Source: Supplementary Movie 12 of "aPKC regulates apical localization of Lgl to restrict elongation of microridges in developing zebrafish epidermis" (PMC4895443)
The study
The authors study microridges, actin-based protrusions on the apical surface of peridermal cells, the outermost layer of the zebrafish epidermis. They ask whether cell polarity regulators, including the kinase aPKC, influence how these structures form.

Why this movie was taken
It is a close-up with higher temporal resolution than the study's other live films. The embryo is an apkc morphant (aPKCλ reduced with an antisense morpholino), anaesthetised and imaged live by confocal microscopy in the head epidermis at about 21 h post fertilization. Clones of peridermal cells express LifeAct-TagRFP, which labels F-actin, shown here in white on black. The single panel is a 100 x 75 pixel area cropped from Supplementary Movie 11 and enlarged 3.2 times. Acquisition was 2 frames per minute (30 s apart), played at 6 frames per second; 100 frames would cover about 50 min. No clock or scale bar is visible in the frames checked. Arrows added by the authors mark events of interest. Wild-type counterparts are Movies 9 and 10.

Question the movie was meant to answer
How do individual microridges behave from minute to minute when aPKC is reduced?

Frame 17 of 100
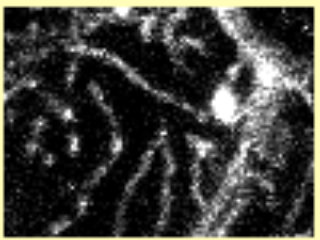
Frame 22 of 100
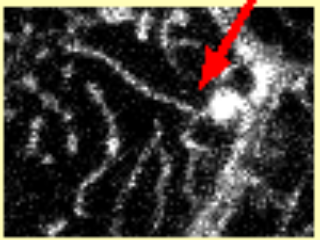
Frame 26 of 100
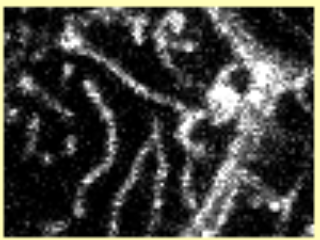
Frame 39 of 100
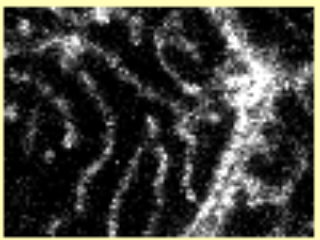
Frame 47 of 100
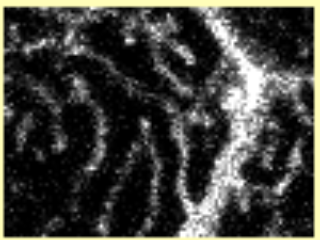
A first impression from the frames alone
A dissolving actin patch may leave seeds that later become a stable ridge branch. Seen: the saturated patch (frames 12-26) opens into a ring and mesh (29-37). A short streak remains in its former area (39-46), links to the arced ridge (49-57) and condenses to a compact spot (58-80). From 80 that spot is captured into a side link that thickens and reaches the border by 92-97. The notes describe these steps separately. Linked together, they suggest that a temporary dense patch can deposit seeds, so ridges would not arise only from pegs joining end to end. Inference: a remnant of crosslinker, membrane fold or nucleator keeps the site competent. The mesh stage around 34-39 is the weakest link in the lineage, because the streak may be new.

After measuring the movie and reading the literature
One fading actin patch left a lasting remnant
In one skin cell of an aPKC-depleted zebrafish embryo, a bright actin patch beside the cell border fades but a small strip at its lower rim persists, brightens into a dot and joins the border, while the other fading spots measured give no sign that patches generally seed new ridges.

First, what is missing: seeding needs a second marker, which this single-channel movie lacks, and the one population test that could be run did not support it. What remains is one patch in one cell.

Microridges grow when small actin pegs and short ridges join. The first reader proposed another route: a bright patch dissolves, leaves a seed, and the seed becomes a stable side branch.

The lineage is better than feared. After correction to the three-cell vertex, the patch is saturated at frames 13-22 and loses three quarters of its brightness by frame 40. Its lower-left rim remains as a faint strip through the mesh stage. Tracked back from frame 70, the later spot leads unbroken into the patch rim in three reference frames at two filter scales, but not at the smallest. A kymograph shows one continuous band. Such long-lived blobs occur in only 2-8% of control footprints. Still, between frames 44 and 55 material from the neighbouring ridge lies against the strip, and continuous brightness does not prove the same filaments.

The ending is weaker. The spot meets the border side by frames 80-86, partly because the border approaches; the ridge side thins again by frames 89-98. A stable branch is not shown. The site was not new: a ridge already ran into it in frames 1-9.

The general claim fails on counts. Of 19 other fading bright maxima here, one left a blob lasting 30 frames. In wider movies, sites were compared with matched sites. After fading, morphant sites scored 0.58 (n=13) and wild-type 0.67 (n=25, P=0.01). Wild-type sites, however, were at least as rich before: 0.71 before and 0.59 after (n=17), 0.80 and 0.64 (n=12). Morphant values were 0.67 and 0.58 (n=8), and 0.58 and 0.64 (n=6), the one small rise; nothing was significant. Small samples leave a rare effect open.

The paper uses these movies to show fusion only. Its live panels, movie legends and supplementary legends do not describe patch remnants. Elsewhere, ridges dissolve to foci and rebuild around division, begin as punctae, and have periplakin or keratin patterns that precede or outlast F-actin; that last paper is nearest. Best reading: local remodelling with one surviving rim element, cause untested. Imaging LifeAct with periplakin and a membrane marker would decide.

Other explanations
1. True seeding by a deposited nucleator, crosslinker or fold (about 10%). For: continuous remnant inside the footprint, later brightening; a 30-frame blob in only 2-8% of control footprints. Against: ridge there beforehand; 1 of 19 other fading maxima left a 30-frame blob; no significant gain at patch sites; branch not stable.
2. Unrelated arrival, or an extension of the neighbouring ridge (about 14%). For: material between ridge and spot at f45-55, two adjacent blobs at f44-48, no track at sigma 3.5. Against: no gap in the rim band from f30 to f70.
3. Focus or projection change of a border fold, the rim being its edge (about 11%). For: the ring or hole beside the vertex appears at f12-34 and again at f72-91. Against: neighbouring ridges stay sharp while the patch fades. Not excluded with a single projected channel.
4. Saturation or bleaching: rejected; overall mean falls ~18% over the movie, the patch ~75% in ~8 min.

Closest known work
Nearest: PMC7535935 (opened, passages). Periplakin forms continuous structures just before F-actin pegs coalesce, possibly a template, and the keratin pattern persists after F-actin is lost under CK666. Same idea: a site can stay competent when actin falls. Differs: drug or cytokinesis, other markers. What is left as new is one descriptive case: a rim of a spontaneous patch outliving it by 20 min or more and then joining the border. It also cites van Loon 2020 for peg coalescence (not found in searches, not opened).
PMC4309568 (opened, passages): ridges shrink to actin foci before cytokinesis, reappear as dots and become longer. Differs: whole cell, in division.
PMC6704121 (opened, passages): ridges begin as Arp2/3-dependent punctae. Differs: no patch history.
PMC10238495 (opened, passages): merging, splitting, growth and shrinkage of ridges; actomyosin condensates discussed. Differs: no patch remnants followed.
PMC11942550 (not opened, abstract listing only): calcium bursts drive fusion and extension of actin structures in Xenopus multiciliated cells.

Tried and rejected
Blob tracking at three filter scales and three reference frames: continuity at two scales, none at the smallest (a check crashed). Null tracking of 8 other peaks: weak, most lie on ridges. Forward tracking from other fading maxima and random footprints: the index remnant is unusual, others mostly leave nothing long-lived; the automatic list missed the index patch itself, because of its border filter, so that was placed by hand. Patch sites versus matched sites, after only: wild-type excess P=0.01, not kept as seeding because sites were as rich before. Bleaching, saturation and repeated frames rejected. Brightest-point vertex tracking jumped to the patch at f17-25, replaced by a guided track.

